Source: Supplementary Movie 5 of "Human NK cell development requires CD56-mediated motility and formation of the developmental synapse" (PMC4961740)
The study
The authors use live confocal microscopy and cell tracking to study how human NK cells behave in contact with EL08.1D2, a mouse stromal cell line that supports NK cell development in culture, and test what CD56 does in this.

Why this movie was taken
It shows the parental (unedited, CD56-expressing) human NK cell line NK92 on a layer of EL08.1D2 stromal cells. It is the control for a matching movie of NK92 cells in which CD56 was deleted with CRISPR-Cas9. There is a single greyscale transmitted-light panel, with no fluorescent marker visible in the frames supplied. The dark line drawn on the images is the track of one followed NK92 cell. One frame every 30 s; the printed clock (min:s) runs from 00:00 to 59:30. The scale bar is unlabelled in the frames; it is probably 10 µm, as in the matching figure.

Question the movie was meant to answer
How do NK92 cells with normal CD56 behave on the stromal cells over one hour, including whether and how they change position, as a reference for cells lacking CD56?

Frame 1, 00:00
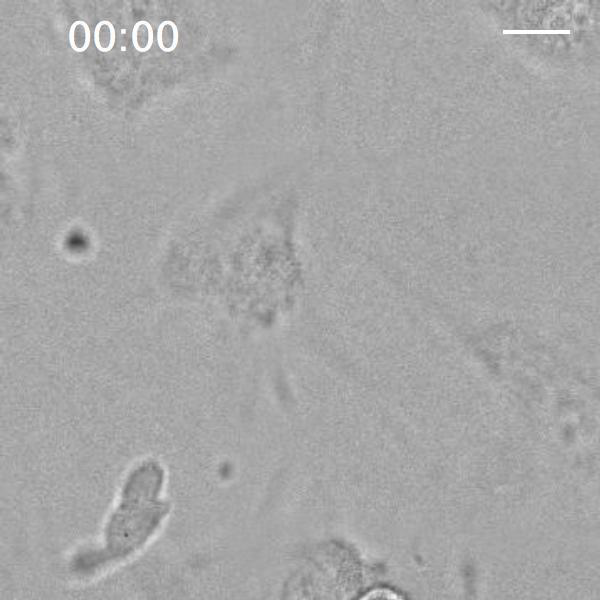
Two cell types share this dish: EL08.1D2 stromal cells, which spread into a thin adherent sheet, and human NK92 lymphocytes, which sit on that sheet and can crawl over it. In culture the stroma supports NK cell development through contact and soluble signals. Lymphocytes generally migrate by amoeboid movement: actin polymerisation pushes out a leading edge, while myosin II contracts the rear and pulls in a trailing uropod. CD56 (NCAM) is an adhesion molecule of the immunoglobulin superfamily, and these unedited cells carry it. The movie therefore sets the baseline for how cells with CD56 move on stroma, against which the knockout can be judged.

At the start, one NK92 cell near the stromal cells is already polarised rather than round. It is about 20 µm long if the bar is 10 µm, with a blunt lobe at one end, a waist, a wider body and a narrow extension at the other end. That shape suits a migrating lymphocyte, and the narrow end may be a uropod, but a single frame cannot show direction or even movement. The stromal cells are so flat that mainly their granular, organelle-rich central regions give contrast; their thin margins nearly vanish. A rounded, refractile cell at the lower edge may be another NK92 cell. No track has been drawn yet.

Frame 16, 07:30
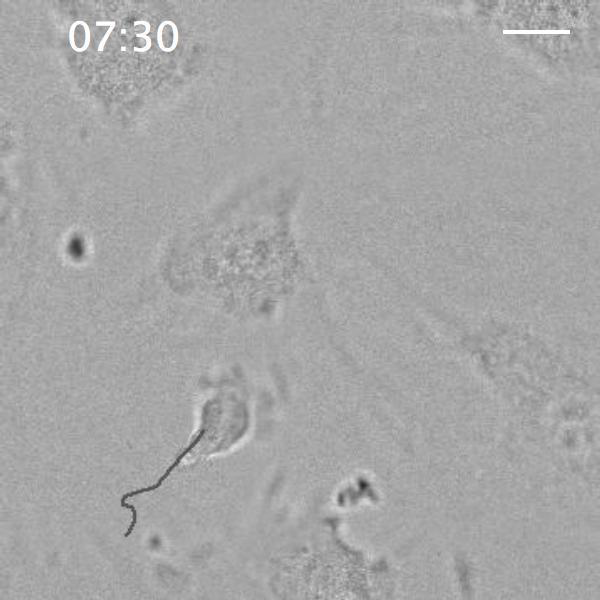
The NK92 cell is migrating, and the narrow end trails throughout, which supports the earlier guess that it is a uropod. The cell first explores: by 01:00 its front has bent sharply to one side, then it swings back, and the track makes a small hook with little net gain. From about 04:00 it commits to one direction, toward the central stromal cell, and its tail shortens as the body advances. The track covers roughly 23 µm (if the bar is 10 µm), about 3 µm/min overall and faster after the turn, within the usual range for amoeboid lymphocytes.

By 06:00 the front has widened into a fan with separate lobes, and at 07:30 thin, irregular protrusions extend ahead of a more compact body. Probably branched actin is spreading the front while myosin II retracts the rear. The front may be probing the stromal cell's thin margin, though that edge is barely visible. The stromal cells hold their positions, so this movement is the NK92 cell's own; CD56's part in it cannot be judged here.

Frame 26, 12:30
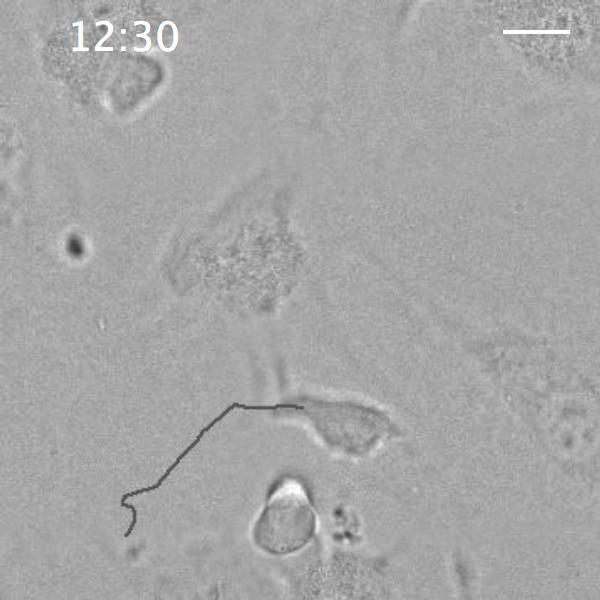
The tracked NK92 cell turns by building a new front and emptying itself into it. At 08:30 a ruffled lobe lies to one side of the old body, and by 09:00 most of the cell has shifted into that lobe, leaving the former body as a thin tail. Probably actin protrusion won out there while myosin II squeezed the rear forward. The cell then elongates and moves on, its tapered rear trailing. The track gains about 16 µm (if the bar is 10 µm), still about 3 µm/min. The cell now skirts the central stromal cell, so the earlier approach was not lasting homing.

Two more probable NK92 cells come into view by the upper and lower stromal cells. The lower one first appears as two small pieces; one enlarges as the other shrinks and vanishes, leaving a rounded body with a refractile cap. It may be squeezing out from under the stroma, though descent from above the focal plane is possible.

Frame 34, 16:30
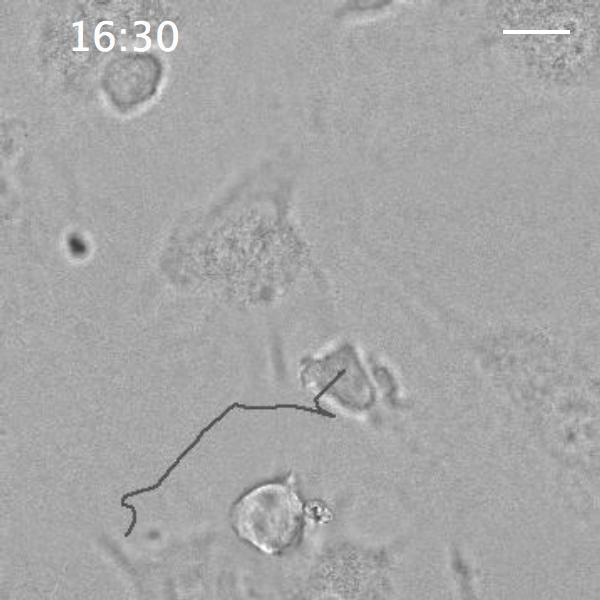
The tracked NK92 cell abandons its front and repolarises almost at a right angle. At 13:00 it still points away from its track, but by 14:00 that end is smooth and blunt, and a broad lobe has grown from near the former rear, toward the central stromal cell. By 14:30 most of the cell has moved into the lobe, and at 15:00 only scraps of the old body trail behind. The lobe arises beside faint strands, perhaps stromal processes that triggered it by contact. This direction is brief too: by 16:30 a separate-looking lobe lies on the far side, probably joined by a thin sheet. The path adds about 14 µm but only about 8 µm net (if the bar is 10 µm), so speed holds while persistence falls.

The lower cell stays put; its cap merges into one round, bright, ruffled body, consistent with emergence from under the stroma, though a focus change remains possible. The upper cell merely rounds up, so motility varies between cells.

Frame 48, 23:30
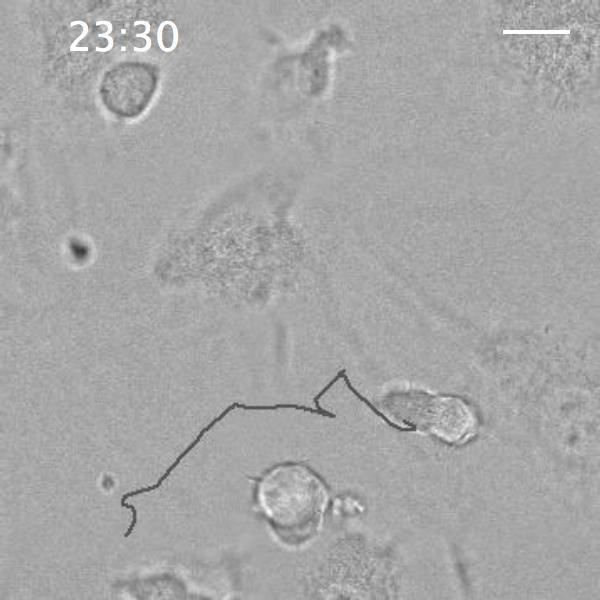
The NK92 cell gives up its approach to the central stromal cell by feeding itself into the far lobe. By 17:30 that lobe is plainly continuous with the body, confirming that it belongs to one cell, and by 19:00 the two have merged into a curved body with a small remnant behind. Displacement then stalls while the front keeps changing: the track gains about 11 µm by 20:00 but only about 3 µm afterwards (if the bar is 10 µm). The front splits into two pointed protrusions at 21:00, then resolves into a single rounded, granular lobe that swings toward the right-hand stromal cell. Probably competing actin fronts slow net progress until one wins. The bright lobe may be thicker or emerging from under stroma, while the flat, dull rear may still be covered.

The lower cell extends a smooth lobe without travelling. An irregular, branched cell, probably another NK92, crawls in near the top, and one more enters at the bottom, so several cells are motile.

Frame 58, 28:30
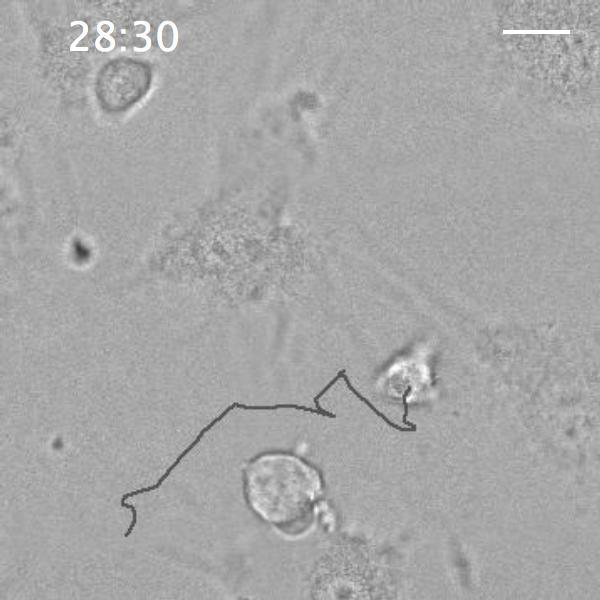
The tracked NK92 cell is now held by its rear while its front keeps exploring. The front stretches toward the right-hand stromal cell by 24:30, making the whole cell about 20 µm long (if the bar is 10 µm), then withdraws into a smooth ball by 26:00. By 27:00 ragged protrusions have grown out again in other directions, and at 28:30 the cell is compact and bright. The dull rear barely moves until it can no longer be told apart, so actin at the front probably pushes against a rear that is firmly adherent or wedged under stroma. The track gains only about 6 µm, mostly by 24:30. Its tip sits on the rear, so it understates how active the front is: the cell is stalled but not quiescent.

The lower cell's smooth lobe shrinks as its bright body enlarges, so the lobe may be a part still under stroma rather than a new protrusion. The branched upper cell shifts toward the central stromal cell and loses contrast, perhaps slipping beneath stroma or out of focus.

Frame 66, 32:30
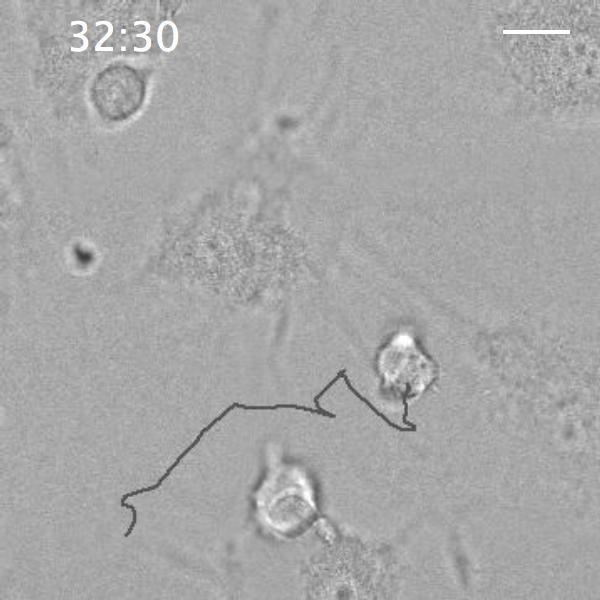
The tracked NK92 cell pauses on top of its anchored rear, then starts to repolarise. By 29:00 its ragged protrusions have been drawn into a round body, which stays compact through 31:00; from 29:00 to 30:30 the dull rear shows as a dark disc inside the body's bright ring. The body has therefore probably pulled back and risen over its attachment, with cortical contraction temporarily overcoming the front. In the same study's movie of a tethered CD56bright NK cell, the anchored end likewise shows through a raised, refractile body. Ruffles return at 32:00, and by 32:30 a bright, pointed protrusion faces away from the old path. The track gains almost nothing, so this is a change of shape without migration.

The lower cell's broad body narrows and a blurred protrusion extends from its far side. Its smooth lobe becomes a sharply rimmed disc overlapped by the body, so the lobe is not simply emptying; it may likewise be an attached base. The beaded body touching this cell is probably a separate fragment or debris, because it had already settled there at 01:00, before the cell appeared.

The dark end of the branched upper cell moves about 3 µm toward the central stromal cell, and a faint lobe appears at that cell's edge by 32:00, favouring movement under the stroma, though focus remains an alternative.

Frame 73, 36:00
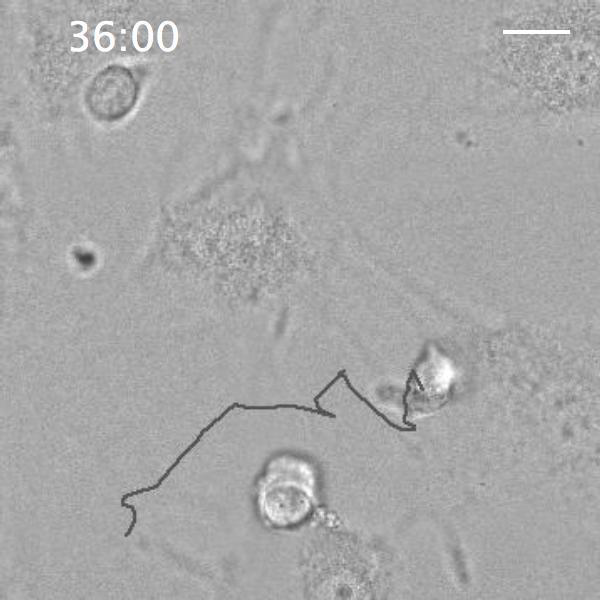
The tracked NK92 cell has resumed vigorous protrusion but still cannot translate it into migration. Its pointed front lengthens and branches by 33:30, reaching about 14 µm from base to tip (if the bar is 10 µm), then pulls back by 34:00. A smooth, two-lobed extension follows at 35:00, and by 36:00 most of the body is a compact, bright mass on the side toward the right-hand stromal cell. The track adds about 5 µm but only about 2 µm net. A dull lobe persists beside the base, with a thin sheet now visible next to it, supporting a retained rear that is adherent or wedged under stroma. Probably actin extends each front, and contraction withdraws it before the rear releases.

The lower cell absorbs its blurred protrusion into a rounded cap over the rimmed disc, again gathering its body above one spot. The upper cell's dark end has nearly stopped; by 35:00 a sharp line runs from it along the central stromal cell's margin, perhaps the edge of the flattened cell or of stroma that it lifts.

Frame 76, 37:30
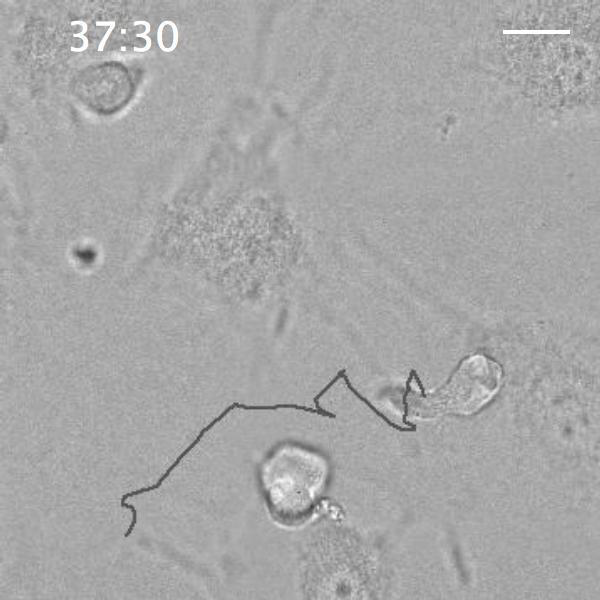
The tracked NK92 cell now stretches its front out while its rear stays put. By 36:30 the bright, compact mass has extended toward the right-hand stromal cell, and by 37:00 it has flattened into a granular body whose leading lobe reaches that cell's granular region. The lobe then pulls back by about 2 µm, leaving a rounded, smooth-edged front at 37:30. The cell is about 19 µm long (if the bar is 10 µm), yet its tip of track gains only about 1 µm and the dull rear stays beside the base. Flattening from a refractile ball suggests the front is spreading and gripping the substrate, or slipping under a thin stromal margin. Probably actin-driven extension still outpaces release of the rear.

The lower cell's rimmed disc persists until 37:00, then loses most of its rim as the body takes on an angular outline. The body probably leans or spreads over its base and hides it, rather than absorbing it. The branched upper cell's dark end fades from 36:30, as if its rear were following the rest of the cell toward and under the central stromal cell, although loss of focus could look similar. The rounded upper-left cell becomes oval with pointed edges, perhaps starting to polarise.

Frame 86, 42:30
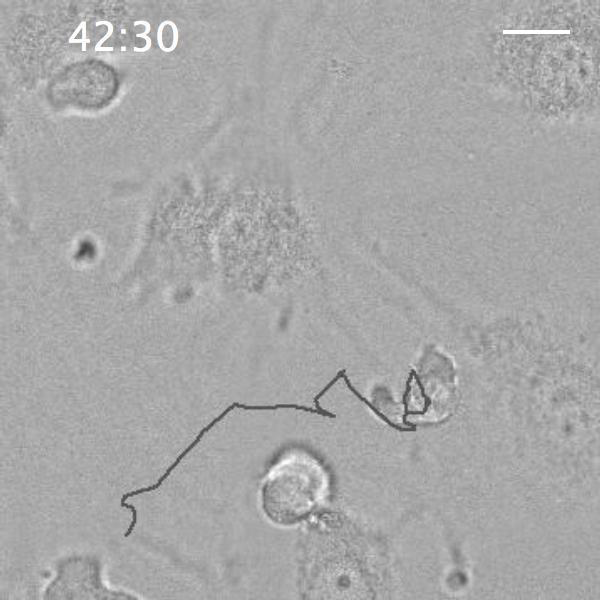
The tracked NK92 cell makes its longest reach yet, then fails to follow it. By 38:30 the pointed front touches the granular region of the right-hand stromal cell, roughly 23 µm from the rear (if the bar is 10 µm). The front ruffles and withdraws from 39:00. At 40:00 only a thin neck joins the withdrawn body to the dull rear; by 41:30 the body is compact beside its base, and by 42:30 it sends a new lobe out sideways. The track curls back on itself, adding about 6 µm of path and no forward gain. Recoil toward a fixed rear supports anchorage: probably the front's adhesions let go before the rear's.

A deformation travels across the central stromal cell. Light and dark edges shift along the margin facing the branched cell's approach from 38:30 to 41:00; by 41:30 a bright line crosses the granular region and a small dark spot appears at the opposite margin. The branched NK92 cell is probably crawling beneath the stromal cell and lifting it, though passage over the top is not excluded.

The lower cell rounds up with its rimmed disc visible again, so the disc is a lasting part of how it sits. The upper-left cell extends a blunt lobe and shifts about 3 µm, confirming it had polarised. A flat, lobed cell, probably another NK92, enters at the bottom.

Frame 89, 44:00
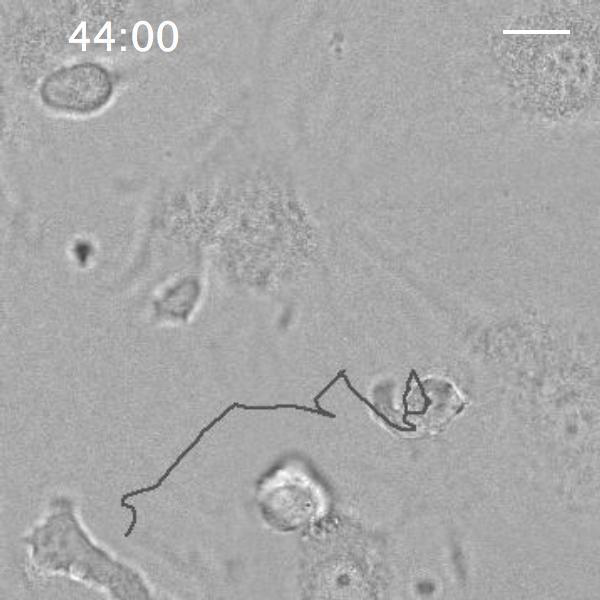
The tracked NK92 cell gives up its sideways lobe and turns back toward the right-hand stromal cell, still without migrating. The lobe shortens by 43:30 while ragged protrusions appear on the side facing that stromal cell, and by 44:00 they form a short point. Meanwhile the dull rear broadens, and a continuous edge now curves from it to the body. So the rear is not an inert anchor: cytoplasm is probably flowing back into it, or it is spreading. The track gains essentially nothing.

Other cells make more headway. The lobed lower-left cell throws out a new front lobe at 43:30 and becomes elongated, its front advancing about 9 µm in 1.5 min (if the bar is 10 µm).

At the central stromal cell's edge, the small dark spot grows into an oval body at 43:30, angular by 44:00. It lies where the travelling deformation ended, with a bright line still leading back into the granular region, so it is probably the branched NK92 cell coming out on the far side after crossing beneath the stroma. Refocusing could contribute. The upper-left cell reabsorbs its lobe and becomes a smooth oval, shifting only about 1 µm.

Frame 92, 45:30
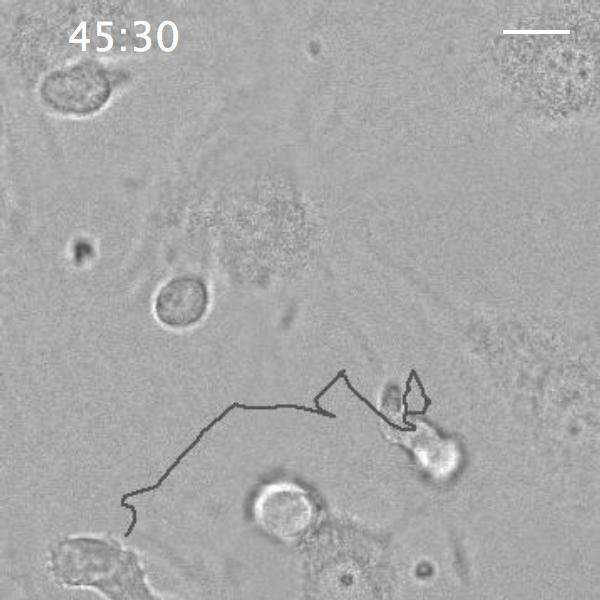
The tracked NK92 cell splits its front, then lets one lobe win, pulling most of its body off the old path without freeing the rear. By 44:30 it has flattened and extended two lobes. At 45:00 the one toward the right-hand stromal cell has a refractile tip, swinging away from that cell, while the other thins. By 45:30 this front has drawn back about 4 µm (if the bar is 10 µm) as most of the body gathers into it, thick and bright. The dull rear shrinks to a narrow remnant, so its recent broadening was transient; contraction is probably emptying it forward. The track does not advance.

The lobed lower-left cell withdraws its new front by several micrometres, so that advance did not last. The cell at the central stromal cell's margin lengthens, then rounds to about 8 µm, consistent with completing its exit from under stroma. The lower cell's cap collapses into a bright ring around its disc, suggesting that the body has rounded up and now stands over its base, though a depth change could contribute.

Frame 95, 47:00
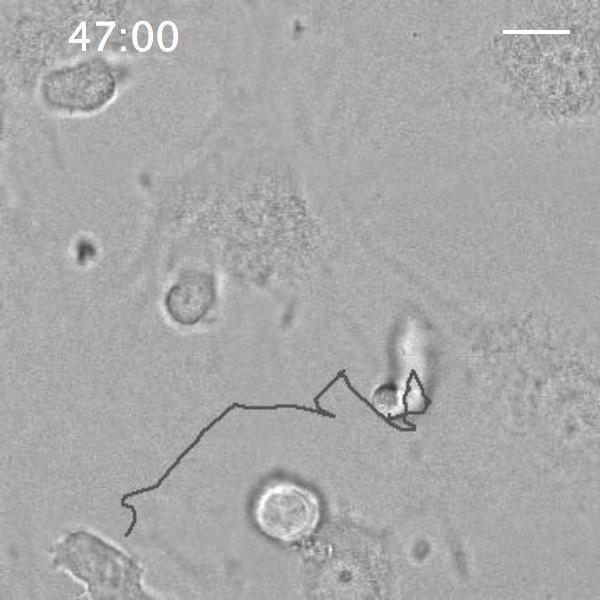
The tracked NK92 cell abandons its front and redirects its body around the anchored rear. By 46:00 the front has recoiled into a thick, refractile mass over the base. By 47:00 the old side is empty and a smooth column reaches about 15 µm the opposite way (if the bar is 10 µm), its tip advancing about 10 µm in the last minute and 6–7 µm of that in the last 30 s. That far exceeds its crawling speed of about 3 µm/min. With the column blurred while the rear is sharp, this suggests a poorly attached body rising above the stroma and pivoting or being squeezed out, rather than crawling. The rear rounds into a rimmed disc of about 5 µm, resembling the lower cell's, perhaps a shared form of anchorage at or under the stroma. The track retreats about 3 µm toward it.

The lower cell stays rounded over its disc. The cell by the central stromal cell becomes irregular and duller, shifting 1–2 µm toward it, perhaps spreading or slipping back beneath its margin.

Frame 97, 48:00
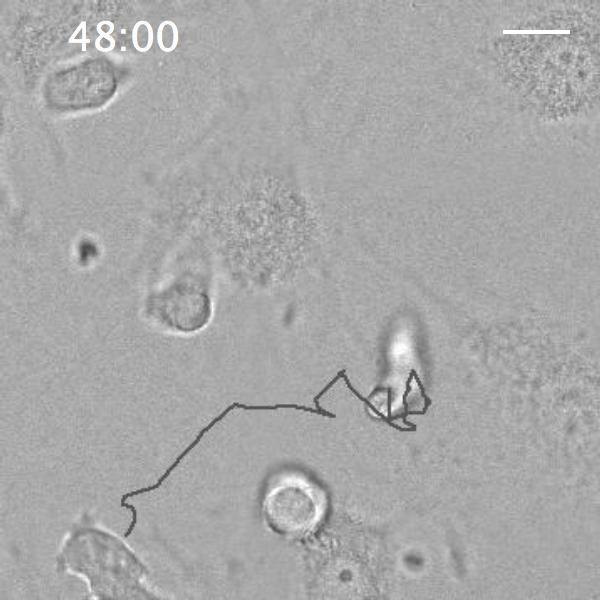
The tracked NK92 cell keeps its body extended from the anchored rear without gaining ground. The column's tip holds about 15 µm from the base (if the bar is 10 µm), so the rapid swing of the last interval was a single event. At 47:30 the column is broader and granular with an uneven edge, then narrow, smooth and blurred again by 48:00. Probably it briefly settled or ruffled and then lifted, though a small focus shift could contribute. The rimmed rear persists, shifting only about 1 µm, while the track moves about 4–5 µm toward the column, reflecting a redistributed body rather than crawling.

The cell by the central stromal cell now also has a sharp-rimmed disc, with a ragged protrusion to one side and a faint lobe reaching toward that stromal cell. Renewed spreading onto or under its margin is likely. Three cells now show such discs. They probably mark a small base seen beside or through a raised body, because they appear where a cell is held while the rest of it lifts; confinement by stroma and simple optical overlap remain possible. The lower cell's body leans over its disc by 1–2 µm.

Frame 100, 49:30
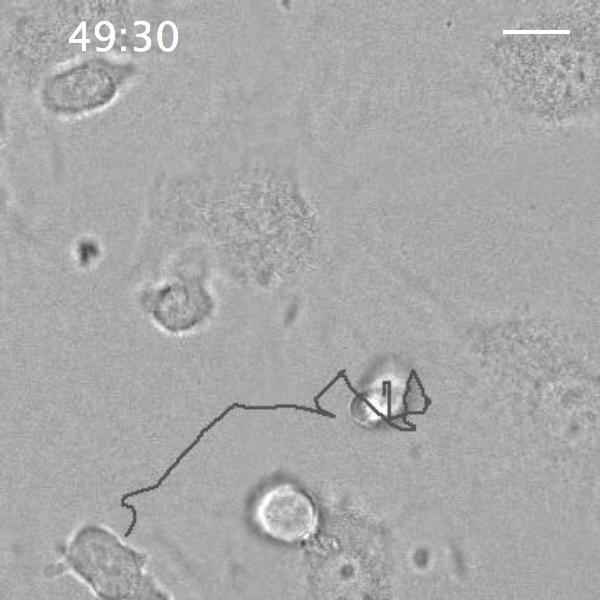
The tracked NK92 cell pulls its raised column back onto its rear rather than crawling after it. The column shortens from about 15 to 11 µm base to tip (if the bar is 10 µm), mostly after 48:30, and becomes a broad, refractile mass: slow withdrawal, unlike the earlier fast swing, and consistent with cortical contraction. The dull rear turns ragged at 49:00, then is rimmed again at 49:30, about 2 µm farther from the body. The anchorage is therefore not rigid; the rear may be slipping or refilling. The track doubles back by about 2 µm.

The cell by the central stromal cell loses its disc as it elongates sideways at 49:00, then rounds with only a partial outline, so a disc is a passing posture in this cell rather than a permanent structure. The lower cell's off-centre cap becomes a concentric ring, suggesting that its body now stands directly over its base.

The lower-left cell narrows its broad front and extends short side spikes without advancing, while the upper-left cell's pointed end lengthens 1–2 µm.

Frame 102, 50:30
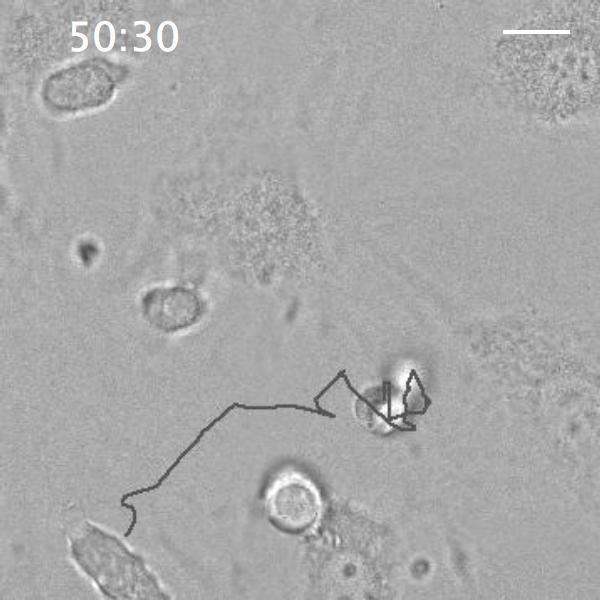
The tracked NK92 cell redistributes itself again around its attached rear instead of crawling. By 50:00 its thick mass has become a narrow, blurred, refractile lobe swung about 4 µm toward the right-hand stromal cell (if the bar is 10 µm), while the rear has widened from about 5 to 7 µm and turned granular. Cytoplasm is probably being pushed both ways, refilling the rear as the free part lifts and pivots, so the withdrawal seen last time did not end in a compact cell. By 50:30 the lobe shortens slightly and the track gains at most 1 µm.

The lower cell's body tilts off its disc again, and the disc shifts 1–2 µm, so it is probably rocking on a small contact rather than settling. The cell by the central stromal cell draws in its ragged shoulder to a smaller oval, so its spreading onto that margin has not lasted. The lower-left cell loses its spikes and narrows without advancing, and the upper-left cell's point retracts 1–2 µm.

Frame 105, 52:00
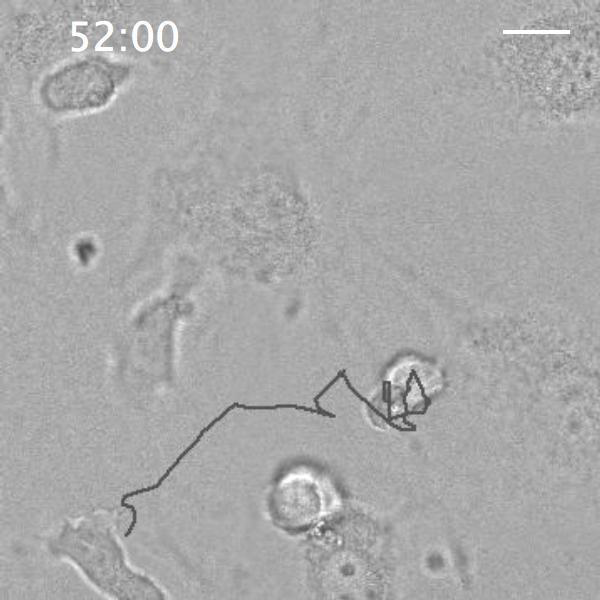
The NK92 cell by the central stromal cell switches from a compact oval to rapid, flat spreading. After turning angular at 51:00, it sends two leg-like protrusions away from that stromal cell at 51:30, and by 52:00 they bound a faint sheet reaching about 8 µm beyond its former edge (if the bar is 10 µm). A small dark remnant and a faint strand still lie toward the stromal cell. Probably actin drives a thin front while the rear stays attached; slipping beneath stroma could equally lower the contrast.

The tracked cell's blurred lobe extends slightly, becomes ragged and sharp by 51:30, then forms a smooth, broad body toward the right-hand stromal cell. This suggests that the raised part has settled and spread. The rear shrinks to a narrow remnant, so cytoplasm has probably moved forward, but the track gains nothing.

The lower cell pushes a small pointed lobe toward its stromal neighbour. The lower-left cell rebuilds a ruffled fan about 11 µm wide, advancing only 1–2 µm.

